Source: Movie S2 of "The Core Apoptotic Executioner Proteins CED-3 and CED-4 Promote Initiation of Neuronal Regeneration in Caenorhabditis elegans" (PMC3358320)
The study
The authors use a femtosecond laser to cut single fluorescent axons in living C. elegans, follow the injured neuron, and test whether genes known from programmed cell death, such as the caspase gene ced-3, affect what happens after the cut.

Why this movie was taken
It is the wild-type reference for the first 5 h after the cut, to be compared with a matching movie of a ced-3 mutant. It shows one ALM mechanosensory (touch) neuron, with its cell body and cut axon, in a worm held by suction in a microfluidic channel; for high-resolution movies in these devices the buffer contained 0.05% tetramisole, which partly paralyses the worm. The single greyscale panel shows a fluorescent protein filling the neuron, most likely GFP under the mec-4 promoter (the caption does not name the strain). ALM axons were normally cut 20 µm from the cell body. The cut is at 0 min; frames are 10 min apart, with the printed clock running from 10 to 300 min. Scale bar 10 µm.

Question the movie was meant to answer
What, if anything, changes in the neuron on either side of the cut during the first 5 h, when, and where?

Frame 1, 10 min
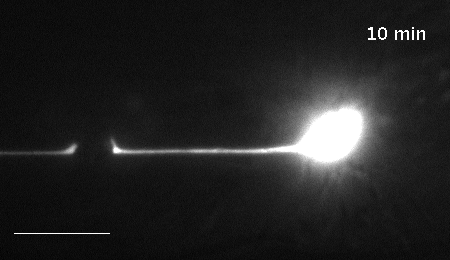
An ALM touch neuron senses gentle touch along the worm's anterior body: its single axon runs forward beside the cuticle, carrying MEC-4 mechanosensory channels and packed with microtubules that guide transport to and from the cell body. The laser has split this cell into two compartments with different prospects. The proximal stump, about 19 µm long here, still joins the soma and its supply of protein, membrane and organelles; the distal fragment, leading toward the head, must live on what it already holds. In other work, C. elegans axons regrow from the proximal side, and severed distal fragments can persist for many hours and sometimes be rejoined. The experiment asks whether apoptosis genes such as ced-3 shape this early response, and this wild-type neuron sets the baseline.

At 10 min both ends have probably resealed, since each still holds cytosolic fluorescent protein right up to its tip. They stand about 4 µm apart, a gap left by the ablation and probably some recoil. Each tip is slightly swollen and bent to the same side, which could be retraction, local tissue distortion or the first outgrowth; one frame cannot decide. Both shafts are smooth and unbeaded, so neither shows degeneration. The soma is saturated, hiding any internal change.

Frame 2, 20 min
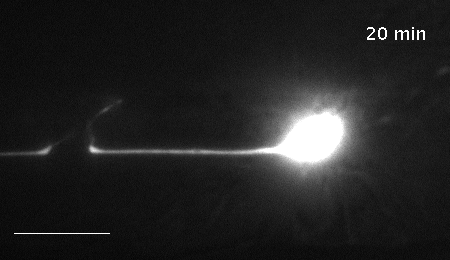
Both cut ends have started to put out new processes within 20 min, so the bent tips noted earlier now look more like first outgrowth than retraction. The proximal spur, about 1 µm long at 10 min, has become a thin process of roughly 6-7 µm that leaves the axon's line sideways, then hooks back toward the soma. The distal stump has sent a fainter strand of about 3 µm into the gap; the two do not visibly touch.

The proximal process gained about 5 µm in 10 min, a pace and thinness that suggest actin-driven, filopodium-like exploration, probably triggered by calcium entry at the cut, though a focus change could have revealed part of its length. The distal strand implies that outgrowth can begin with local materials, without the soma. Its direction shows no fixed guidance yet on the proximal side. The original stump ends remain about 4 µm apart and the shafts unbeaded, with no sign of dieback; the soma's displacement is whole-worm movement.

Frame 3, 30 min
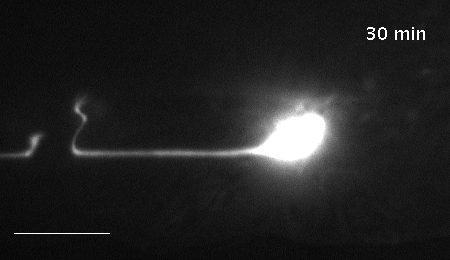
Both cut ends are now remodelling their new processes more than lengthening them. The proximal process stays about 6-7 µm long, but its outer part, which hooked back toward the soma, now zigzags and ends pointing sideways with a faint, frayed tip. Such a large change of course without net growth fits exploratory extension and withdrawal, probably by actin-rich protrusions, with no stable direction yet.

The process also looks brighter and more continuous, so more cytosol has probably flowed into it, although better focus could contribute. The distal fragment behaves similarly: its faint strand across the gap has been replaced by a shorter, thicker outgrowth of nearly 3 µm, bent sideways and flared at the end. It therefore still has enough local energy and cytoskeleton to reshape without the soma.

The two sides do not visibly touch. The stump ends remain 4-5 µm apart, the proximal stump is still about 19 µm long, and neither shaft is beaded, so there is no sign of dieback.

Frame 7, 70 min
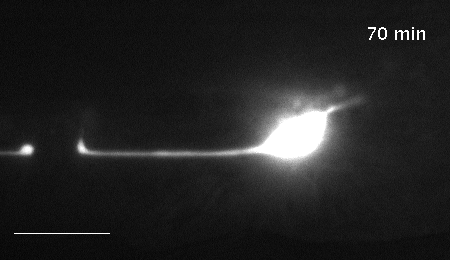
The neuron is withdrawing its first outgrowths at the cut and beginning a new one from the soma, on the side facing away from the axon. The distal outgrowth had collapsed by 40 min into a compact bulb a little over 1 µm wide, which persists. Local actin disassembly or membrane retrieval could cause this; a swollen end alone does not show that the fragment is dying.

The proximal process shortened more gradually, from 6-7 µm to about 3 µm by 40 min, held near that length until 60 min, and is now a 1-2 µm spur with a very faint wisp at its tip. The stump shaft is still in focus, so most of this shortening is probably real withdrawal; the round haze nearby is a separate spot, present beside the axon since 10 min. The early growth was therefore mostly transient exploration.

The soma's rounded rear came to a point at 60 min and now bears a tapering process of about 4 µm. This rapid extension suggests that injury signals reach the soma and promote protrusion there, though a pre-existing posterior neurite coming into focus remains possible. The axon shafts stay unbeaded and the gap remains 4-5 µm, so only the new processes have retracted.

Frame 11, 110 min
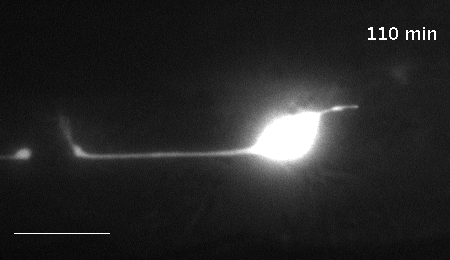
The proximal stump is sending out a process again, so its withdrawal by 70 min did not end outgrowth. From a 1-2 µm spur, the process reached about 4 µm at 80 min and 5 µm at 90 min, with a small swelling along it, then settled back to between 4 and 5 µm, now blurred. It now leans forward, toward the distal fragment's side, whereas the first one hooked back toward the soma. The new direction suggests fresh outgrowth rather than the old process returning to focus. Repeated extension and partial withdrawal probably reflect actin-driven probing not yet stabilised by microtubules.

The soma's posterior process shows no net growth, staying near 4 µm with a small swelling midway. It faded almost completely at 80 min, when the stump shaft was also blurred, and was back by 90 min. This was probably a focus change, which weakens my claim of rapid extension before 70 min.

The distal fragment keeps its bulb but sends out nothing visible. The gap remains 4-5 µm and both shafts unbeaded, so regrowth is still confined to the soma side.

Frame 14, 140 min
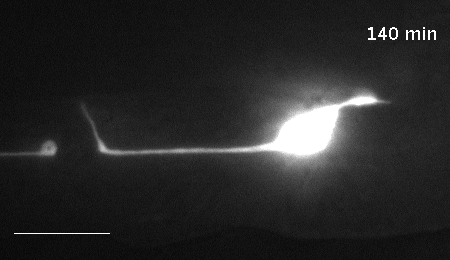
The soma is now the most active site of outgrowth. Its posterior process stayed near 4 µm until 120 min, reached about 8 µm by 130 min, then drew back to about 5 µm while filling into a spindle roughly 3 µm long, as bright as the saturated soma. Cytoplasm has probably moved out of the soma into it, perhaps with organelles or membrane that this marker cannot show. The fine tip beyond the swelling suggests a growth-cone-like advance, though partial collapse could also thicken the process. Growth this clear supports the injury-induced outgrowth I had doubted, even if a short neurite existed before.

The proximal process kept its forward lean, staying near 4 µm until 130 min and now about 5 µm, thin and tapering, a gain small enough to be focus.

The distal bulb has shown a dim centre since 120 min: probably a vacuole or organelle excluding the fluorescent protein, or a curled tip. Its shaft remains unbeaded and the gap about 4.5 µm, so there is neither reconnection nor visible fragmentation.

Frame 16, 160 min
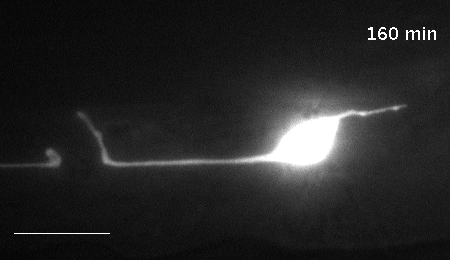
The soma's posterior process is lengthening again as its swelling empties. The spindle, about 3 µm long at 140 min, shrank to a small bright bead by 150 min and is now two slight varicosities on a thin process, while total length rose from about 5 to 7 µm. This weakens the idea of collapse at 140 min: the swelling was probably a transient bolus of cytoplasm or cargo that spread along the process or drained back into the soma.

The proximal process is also probing farther, reaching about 7 µm at 150 min with its outer part curving toward the head, then settling near 6 µm with a mid-shaft kink and a blunter tip. It is growing headward but along a line offset from the distal fragment.

The distal bulb has opened into a hook, so the dim centre was more likely a curled tip than the vacuole I suggested. The fragment can still change shape without the soma, though its shaft remains unbeaded and the gap about 4.5 µm.

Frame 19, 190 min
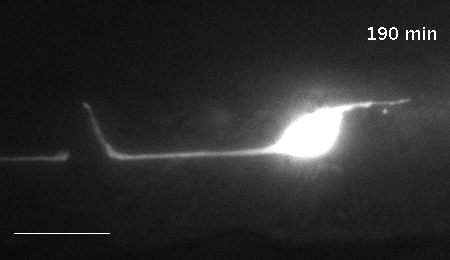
The neuron is holding its soma-side processes near their established lengths while reshaping them. The posterior process, about 7 µm long at 160 min, reached 8-9 µm at 170 min and is back near 7 µm. At 170 min it bore a blurred side branch about 2 µm long at its proximal varicosity; this was gone by 180 min, probably a short-lived protrusion withdrawn, although it may have left focus. The isolated dot beside the process could be the branch's tip or a shed fragment. The process base has meanwhile broadened into a tapered extension of the soma, suggesting that cytoplasm is filling it and perhaps consolidating it.

The proximal process remains near 6 µm but has lost its kink, and keeps its headward lean. Straightening could reflect tension or microtubule entry, neither visible here.

The distal hook rounded into a bulb by 180 min and is now a small upturned tip, probably resorbed locally, though defocus could hide some of it. Its shaft is unbeaded. The stump is now about 1.5 µm shorter than at 100 min, yet the gap has narrowed slightly, to just under 4 µm. A stump dying back would widen the gap, so the worm's body is more likely shortening along the axon.

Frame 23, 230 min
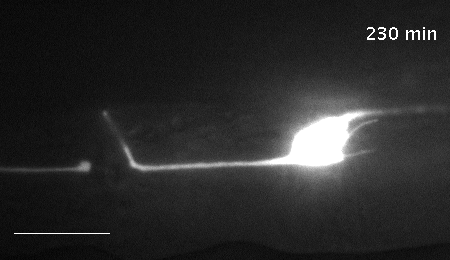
The soma is now becoming multipolar, sending two new thin neurites from its rear face while its first posterior process lengthens. The lower neurite began as a nub at 210 min, reached almost 2 µm at 220 min and is now about 3 µm; this stepwise growth makes a focus artefact unlikely. The second, a curved strand of about 3 µm, is seen only now. The older process stayed near 8 µm until 220 min and now exceeds 10 µm, running out of view. Injury has probably raised protrusive activity across the soma cortex, not just at the cut.

The proximal process forked at 200 min, sent a branch of about 3.5 µm headward at 210 min, then lost its side branches and is again a single shaft near 6 µm. This branch turnover suggests it tests directions without stabilising one.

The distal stump raised a beaded stalk of about 2 µm at 200 min. At 210 min a thin strand of about 1.5 µm ran headward beside its own shaft instead, away from the gap, and by 220 min only the bulb was left. The fragment can thus still protrude without the soma. The gap is unbridged and both shafts remain unbeaded.

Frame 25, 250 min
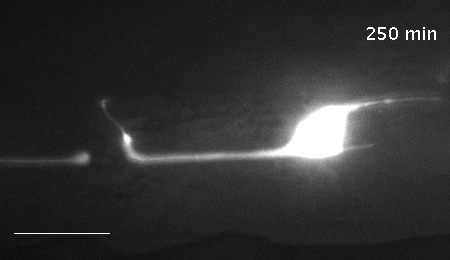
The neuron is filling the base of its regrowing axon while pruning one of its new soma neurites. The proximal process, thin and straight through 240 min, now has a thickened basal 2 µm ending in a bright bead, beyond which a finer strand curves to a small hooked tip. Its length barely changed, at 6 to 6.5 µm, so material has probably moved in from the stump without much extension. As with the earlier soma spindle, the bead could be a transient bolus of cytoplasm or cargo, perhaps with microtubules entering the base. A branch pointing along the viewing axis would look similar.

At the soma, the curved rear neurite was a stub by 240 min and is gone now, leaving a smooth rear face, while its lower neighbour holds near 3 µm. The stepwise loss suggests withdrawal. The older posterior process shortened to about 9 µm, then recovered to nearly 10 µm, with a varicosity midway.

The distal fragment keeps its bulb. The gap remains unbridged and both shafts unbeaded.

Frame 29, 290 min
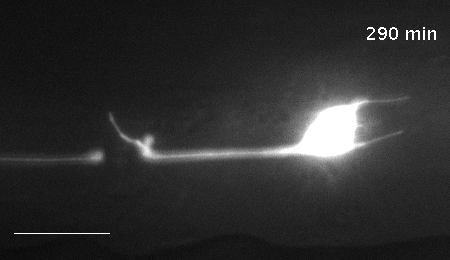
The regrowing axon has branched where material gathered earlier, so the bright bead at 250 min was probably a branch point forming rather than a passing bolus. By 260 min the bead had become a broad wedge and the process had reached 8-9 µm, passing the distal fragment's end about 4 µm to its side without touching it. It had split into two arms by 270 min, and a blunt knob stood beside them by 280 min. One arm remains, curved, headward and about 6 µm long, with the knob, which may be a stalled branch. Material is probably being redistributed among arms that compete for cytoskeleton and membrane.

The soma's neurites also change length within single 10 min intervals. The older posterior one shortened from nearly 10 µm to about 6 µm by 260 min, ending in a bead that suggests retraction, reached about 7 µm at 280 min and is again 5-6 µm. The lower one was near 3 µm at 260 min, 5 µm at 270 min and 3 µm at 280 min, when its base had swollen to a stub, and is now near 5 µm. A tiny spur has appeared between them, close to where the curved neurite was withdrawn by 250 min, so that patch of cortex may be sprouting again.

The distal bulb persists, the gap is unbridged and both shafts remain unbeaded.

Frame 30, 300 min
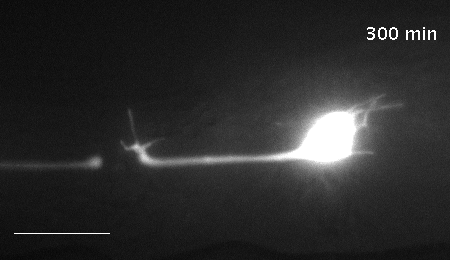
The neuron ends these 5 h still exploring, with neither its axon tip nor its soma committed to one process. The single 6 µm headward arm has given way to three thin arms on a short, thick trunk: one of about 4 µm pointing sideways, a hooked one of about 2 µm toward the head, and one of about 2.5 µm angled back toward the soma, where the knob stood. That knob was therefore probably a branch about to extend, rather than stalled.

At the soma, the lower neurite shortened from about 5 to 2 µm, while the spur seen at 290 min seems to have grown into a kinked strand crossing the older process, which stays near 5 µm. Actin-driven protrusions probably still lack lasting microtubule support.

The distal fragment keeps its bulb and an unbeaded shaft, though only the 10 µm or so nearest the cut is in view. The gap is about 3.5 µm, narrower than the 4-5 µm of the second hour, without either stump growing into it. In this wild-type cell, early outgrowth was thus prompt and repeated on the soma side, weaker and transient on the distal side, without visible reconnection or fragmentation.

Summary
An ALM touch neuron depends on its soma for supplies, so the cut left a supplied proximal stump and an isolated distal fragment. Both ends protruded by 20 min: the proximal process reached 6-7 µm and the distal strand about 3 µm. The distal outgrowth had collapsed to a bulb by 40 min, and the proximal one was a 1-2 µm spur by 70 min. The stump then regrew: its process was about 4 µm at 80 min and about 6 µm at 160 min, leaning headward. It forked transiently at 200 min, thickened at its base by 250 min, reached 8-9 µm at 260 min and ended with three short arms.

The soma showed a posterior process by 60-70 min, exceeding 10 µm at 230 min, when two further neurites were present. Lengths then fluctuated. Actin-driven probing, rarely stabilised by microtubules, probably explains this turnover. Reconnection was not seen, nor fragmentation in the 2-10 µm of distal axon that stayed in view.

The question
Both sides change within 20 min, but unequally. The proximal end grows, withdraws by 70 min, then regrows and branches (160, 260-300 min). The distal end protrudes briefly at 20-30 min, hooks at 160 min and raises a stalk, then a thin strand, at 200-210 min, but makes no lasting growth. The soma also sprouts, clearly by 130 min and from several sites at 230 min.

The movie answers what changes, when and where clearly for this neuron, although defocus blurs some lengths and onset times. It is only a partial baseline: one cell, without an uncut control. Alone it cannot show whether ced-3 matters, nor whether the late branches would last. In the matching ced-3 movie, also one neuron, no process is visible at 20-30 min; the stump grows a short hook by 50 min that stays small.

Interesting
1. The severed fragment repeatedly reshapes (20-30, 160, 200-210 min), suggesting that local actin and energy suffice without the soma. I am confident of the shape changes, less so of the mechanism. The ced-3 neuron's distal end also sends out a process, by about 110 min. Imaging LifeAct and calcium reporters in the fragment would test the mechanism.

2. The soma sprouts away from the cut, perhaps because an injury signal raises protrusion across its cortex or polarity is loosened. Regrowth from both stump and soma is reported 24 h after ALM cuts (PMC6746752). I am fairly sure of the new growth, but not that injury caused it: the first process may have existed before, as the wild-type soma in Movie S1 has a short rear stub in its first frame, and device or drug effects are possible. Compare uncut and mock-cut neurons, and dlk-1 mutants.

3. The stump shortens by about 14% between 100 and 210 min, then holds, while the gap also narrows, from about 4.2 to 3.5 µm by the end. Retraction would have widened it, so shortening of the body, or its tilt, is likelier than dieback. Tetramisole may contribute: levamisole, its active form, causes spastic paralysis by activating acetylcholine receptors on body-wall muscle (PMC5931475). Confidence is moderate; the saturated soma makes a poor landmark. Use unsaturated z-stacks with cuticle landmarks.

